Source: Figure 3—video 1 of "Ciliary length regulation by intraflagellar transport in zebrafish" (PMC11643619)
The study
The authors made a transgenic zebrafish line, Tg(hsp70l:ift88-GFP), that expresses Ift88, a component of the intraflagellar transport (IFT) complex, fused to GFP under a heat-shock promoter. They use it to film IFT in the cilia of several organs of living larvae and compare these cilia.

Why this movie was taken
It is part of the basic description of IFT in different cilia, here the hair cell cilia of the ear crista, chosen first because they are long and easy to detect. The larva is a wild-type transgenic, probably 4 days post-fertilization, heat shocked at 37 °C for 4 h, anaesthetised and embedded in agarose. Single panel, greyscale; bright signal is Ift88-GFP. Spinning-disk confocal, 60x objective, single focal plane, 200 ms exposure. The printed clock runs from 0.00 to 47.76 s, about 0.24 s per acquired frame; some file frames are repeats. Scale bar 10 µm. A white arrow points to one cilium; its meaning is not stated for this movie.

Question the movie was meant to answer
How is Ift88-GFP distributed along these cilia, and how, if at all, does that signal change over time?

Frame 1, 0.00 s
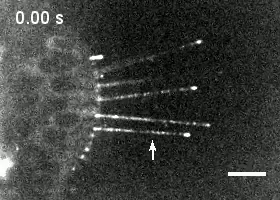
The crista is a sensory patch of the inner ear where each hair cell extends one long kinocilium from its apical surface into the endolymph-filled lumen, coupling its hair bundle to the overlying cupula. Ift88 belongs to the IFT-B complex. In other cilia, kinesin-2 hauls IFT trains from the basal body to the tip, where they are remodelled, and dynein-2 brings them back, supplying and maintaining the axoneme. The movie asks whether Ift88-GFP does this here, and how its trains are spaced and moving.

Heat-shocked cells have made the fusion protein and loaded it into cilia: cytoplasm is dim, with darker ovals that are probably nuclei, while kinocilia some 24–30 µm long stand out. Ift88-GFP lies along them as discrete spots of unequal brightness, as expected of separate trains, rather than an even fill. It is concentrated at the bases, where trains probably assemble, and at several tips, where they probably pool before turning around. Cilia that fade partway probably leave the focal plane. Puncta along the apical surface are probably basal bodies of neighbouring cells, and a bright 3 µm rod may be a short, growing cilium rich in IFT protein. One frame cannot yet show movement or direction.

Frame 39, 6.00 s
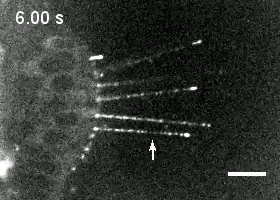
Ift88 is being transported in both directions inside cilia that themselves hold still. Over 6 s the kinocilia keep their length and position, while individual spots move steadily along the shafts. On the arrowed cilium a bright outgoing train advances from about 17 to 20 µm from the base, roughly 0.5 µm per second, as kinesin-2 would carry it. A fainter spot starts near the same place and runs back toward the base at more than 1 µm per second, as expected of a returning, dynein-2-driven train. The two cross other trains as they go, so the gaps and groups seen in any one view are passing patterns, not fixed structures. Mouse kidney-cell cilia carry IFT at about 0.3–0.7 µm per second both ways (PMC4171540), so the outgoing speed is ordinary and the return is fast.

Bases and tips stay bright, so they are standing pools. The uppermost cilium's tip signal lengthens to about 2.5 µm by 6 s, probably because an outgoing train is closing on its tip pool. The short rod and apical puncta stay put, as expected of a small IFT-filled cilium and basal bodies. A dot beside the uppermost shaft brightens by about 2 s and dims by 6 s in the same place; it may be another cilium's tip or a stalled train.

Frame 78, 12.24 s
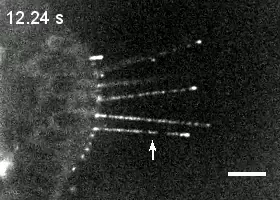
IFT continues both ways without a lull, and loading along each cilium stays irregular. On the arrowed cilium the bright outgoing train keeps advancing at about 0.5 µm per second and closes on the tip, which is why extra signal builds up just short of it from about 10 s. By 12.24 s the tip pool is stretched to nearly 3 µm, as though the train has docked without yet dispersing into it. Behind it lies a nearly empty stretch of about 2.5 µm, separating a mid-shaft group from a distal one. Trains therefore probably leave the base in uneven clusters, and the gap between two clusters travels outward with them.

Return traffic is clearest on the longer neighbour, where one bright train runs from about 23.5 µm at 7 s to 17.5 µm by 11.6 s, roughly 1.3 µm per second. On the uppermost cilium a train leaves the stretched tip at about 6.5 s and heads baseward, while the remaining tail draws into the tip by about 9 s. So departure and arrival both reshaped that pool.

The dot beside the uppermost shaft has brightened again in the same place, which makes a stalled train less likely and another cilium's tip near the edge of focus more likely. The short rod and apical puncta remain fixed.

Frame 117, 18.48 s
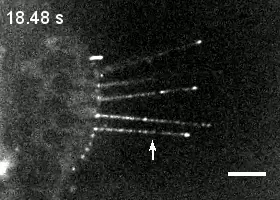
Transport keeps reworking the Ift88 load without depleting the cilia. The empty stretch on the arrowed kinocilium closes by about 13.5 s as trains converge on it from both sides: outgoing signal from mid-shaft and returning signal from the distal group, the latter moving at 1 µm per second or more. By 18.48 s its distal shaft carries only weak signal, and the stretched tip pool has contracted to a compact spot, probably because the docked train has merged into it.

Two other kinocilia now each show one unusually bright mid-shaft spot. On the arrowed cilium's longer neighbour, about 13 µm out, it is an outgoing train that has advanced steadily since about 15.6 s at 0.5 µm per second. On the kinocilium above, two things coincide near 17 µm. Some Ift88 has sat still there from about 11 s, especially clearly from 15 to 18 s, while almost everything around it moved; at about 18.3 s an outgoing train reaches the same point. This is probably a stalled train, so continuous movement is the rule here but not without exception.

The dot beside the uppermost shaft dims, weakly brightens and dims again in place, still consistent with another cilium near the focal limit. Bases and the short rod remain stable.

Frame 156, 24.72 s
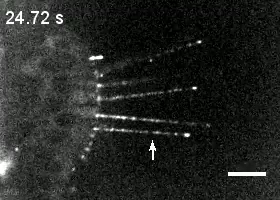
The unusually bright spots at 18.48 s are moving loads, not fixed deposits. On the upper of those two kinocilia the combined signal does not vanish but moves on toward the tip, from about 17 to 20 µm, at roughly 0.6 µm per second, and breaks into smaller puncta on the way; the material that had stalled there has gone with it or dispersed. On the arrowed cilium's longer neighbour the bright mid-shaft spot keeps moving outward at about 0.5 µm per second. It is one continuous outgoing train, while several fainter trains pass it in the opposite direction.

The arrowed cilium now shows a clear departure. At about 19 s, shortly after its tip pool became compact, a train leaves the tip and runs back to about 16.5 µm by 24.72 s, at 1.1 µm per second. With outgoing trains crossing it, this refills the nearly empty distal shaft with separate spots. The tip stays bright, so the pool outlasts what it sends away. The longest well-focused cilium's tip and distal shaft have weakened considerably, which could mean fewer trains reaching them or a slight shift out of focus.

The dot beside the uppermost shaft dims and returns in the same place, still favouring another cilium's tip.

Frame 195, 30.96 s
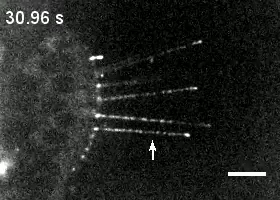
Each kinocilium keeps redistributing its own Ift88 load, out of step with its neighbours. The return train that left the arrowed cilium's tip continues baseward, reaching about 11 µm by 29.5 s. On its longer neighbour the bright outgoing train arrives near 17 µm at about 27 s just as a returning train passes, and the returning one then runs back at roughly 1.3 µm per second. The kinocilium next above the pair has a roughly 2 µm mid-shaft gap by 30.96 s, while outgoing trains fill the stretch just short of its tip. Such uncoordinated changes argue against a shared focus shift and suggest that each cell releases and returns trains independently.

The uppermost tip signal again stretches to about 2.5 µm. This time a separate spot just short of the tip edges outward from about 29 s and closes on it, so a train is probably arriving.

On the longest well-focused cilium the distal third is at its dimmest, although it carried a strong load in the first seconds. Its shaft closer to the base has barely dimmed, so either fewer trains now occupy the distal part or that end has slipped partly out of focus. Bases, short rod and cilium lengths remain stable, so traffic continues without visible growth or shortening.

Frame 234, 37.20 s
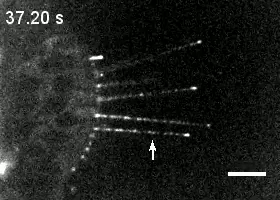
Two-way transport continues as each kinocilium again redraws its Ift88-GFP load without changing length. On the arrowed cilium an outgoing and a returning train cross at about 33 s, 12 µm from the base: one goes on outward at about 0.5 µm per second, the other back at about 1.3. By 37.20 s its closely spaced spots have given way to short clusters separated by gaps of about 2–3 µm, consistent with irregular train release. On its longer neighbour, a bright patch about 7.5–8 µm from the base persists for the last 2 s, after a returning train comes in there. A short pause is possible, but opposing trains overlapping would look similar.

On the kinocilium above this pair, a train that was about 10 µm out near 34 s is now a bright spot 11 µm out, heading for the tip across an emptier mid-shaft. Another outgoing train runs well ahead of it, near 20 µm.

The uppermost tip has become compact again, because the spot that was approaching it merged with the tip by about 33 s. On the longest well-focused cilium the tip is sharper and signal reaches farther along the distal shaft, with trains visible there in both directions; renewed supply or better focus could explain this. The short rod and apical puncta persist.

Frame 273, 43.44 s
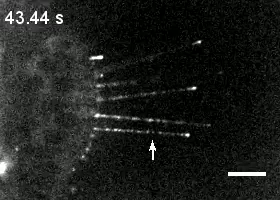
The kinocilia are still moving Ift88 both ways along shafts that hold their length, and one outgoing train is now especially easy to follow. On the kinocilium above the arrowed pair, the bright spot about 11 µm out advances continuously, reaching about 14.5 µm by 43.44 s at 0.5 µm per second, with no sign of stopping. At that pace a train needs about 50 s to travel a 25 µm cilium, whereas a returning train takes only about 20 s.

The arrowed cilium's clusters have broken into smaller spots. Two outgoing trains on it keep their spacing of roughly 3–4 µm as they advance together, while a returning train passes below them toward the base. On its longer neighbour a train runs back from about 21.5 to 17 µm between 37 and 41 s, at about 1.3 µm per second.

The uppermost tip pool stays compact until about 42.5 s, then stretches to about 2.5 µm, probably as another outgoing train reaches it.

A faint spot far out along the line of the dim kinocilium below the uppermost one brightens near 43.5 s. It has stayed in that place, about 32 µm from the base, and is probably that cilium's tip, with the shaft between out of focus or sparsely loaded.

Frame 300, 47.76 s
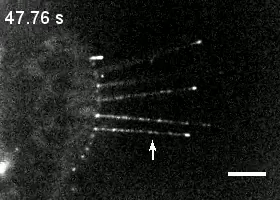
The kinocilia end the recording as they began, with Ift88 still moving both ways through shafts of constant length, so IFT here looks like steady maintenance rather than growth. On the kinocilium above the arrowed pair, the outgoing train reaches about 17 µm by 47.76 s, still at 0.5 µm per second. Separate signal near 18.5 µm is probably a returning train coming the other way. Its elongated tip signal becomes compact. The arrowed cilium's longer neighbour carries a similar outgoing train from about 22.5 to 24 µm after 44 s, while fainter trains return past it at more than 1 µm per second.

On the arrowed cilium two outgoing trains advance by about 2 µm, one of them from 17 to 19.5 µm, and weak, closely spaced spots fill much of the mid-shaft. Its base and tip pools persist, as expected if supply and return roughly balance.

The uppermost tip draws in to a compact spot by about 46 s, then carries a faint tail again at 47.76 s. That pool therefore has not settled; a train is probably reaching or leaving it as the movie ends.

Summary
Each crista hair cell carries one long kinocilium, in which Ift88, an IFT-B protein, travels as separate trains. In other cilia, kinesin-2 moves trains to the tip and dynein-2 returns them. Here Ift88-GFP forms uneven spots along well-focused shafts about 25–30 µm long, with persistent bright bases and several bright tips. From 0.00 to 47.76 s the cilia hold their length and position while spots run both ways: outward at about 0.5 µm per second, and back, as fainter trains, at about 1.1–1.3 µm per second. On the arrowed cilium an outgoing train crosses the distal shaft and stretches the tip pool at about 12 s, leaving a 2.5 µm gap that closes by about 13.5 s; a train leaves the same tip at about 19 s. One patch on the kinocilium above stays at 17 µm from about 11 to 18 s, probably a stall. Neighbours change out of step, arguing against a shared focus shift. Supply and return therefore probably balance, maintaining these cilia without visible growth. Background haze fades during the movie, and cell-body signal above it falls by only about a fifth, probably through bleaching.

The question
The movie answers the question well. Distribution: Ift88-GFP occupies the cilia as discrete, irregularly spaced spots, concentrated at bases and often at tips (0.00 s). Change: the spots travel in both directions within fixed shafts throughout. An outgoing train is clearest on the arrowed cilium from 0 to 10 s and on the kinocilium above the pair after 36.6 s; returning trains are clearest on the longer neighbour from 7 to 11.6 s and on the arrowed cilium from 19 to 29.5 s. The outgoing speed is typical of mammalian cilia, where IFT runs at about 0.3–0.7 µm per second both ways (PMC4171540); return here is more than twice as fast as outward travel. The motors are not labelled, so kinesin-2 and dynein-2 are inferred from direction. At 0.5 µm per second a train needs about 50 s to go from base to tip, so no full outward journey fits in the recording.

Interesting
1. Return trains look fainter than outgoing ones. If equal amounts of Ift88 go out and come back, faster return alone would leave less than half as much returning as outgoing Ift88 on the shaft. In Chlamydomonas, trains also split and mix at the tip before returning (PMC5662288), which would make each one smaller. The speed difference is sure, the cause is not; bleaching all but one outgoing train and counting what returns would test splitting.

2. The uppermost tip signal lengthens and compacts repeatedly (stretched near 6, 31 and 43 s). Near 31 s a spot approaches and merges with the tip, and near 6.5 s a train leaves. Arrival and departure thus both appear to reshape the pool. Bleaching the tip or photoconverting tagged Ift88 would measure how long protein stays there.

3. Tip and distal load vary between neighbours and over time. The arrowed tip stays bright, whereas the longest well-focused kinocilium's tip and distal third fade to a minimum between about 22 and 31 s and partly recover by 37 s. Fluctuating supply or a small focus shift could do this; z-stacks with an axoneme marker would separate them.

4. The short apical rod, about 3 µm long, stays bright along its whole length. A young cilium may hold IFT protein more densely than a long one. This is a guess; acetylated tubulin staining and later imaging could show whether it is a cilium and grows.

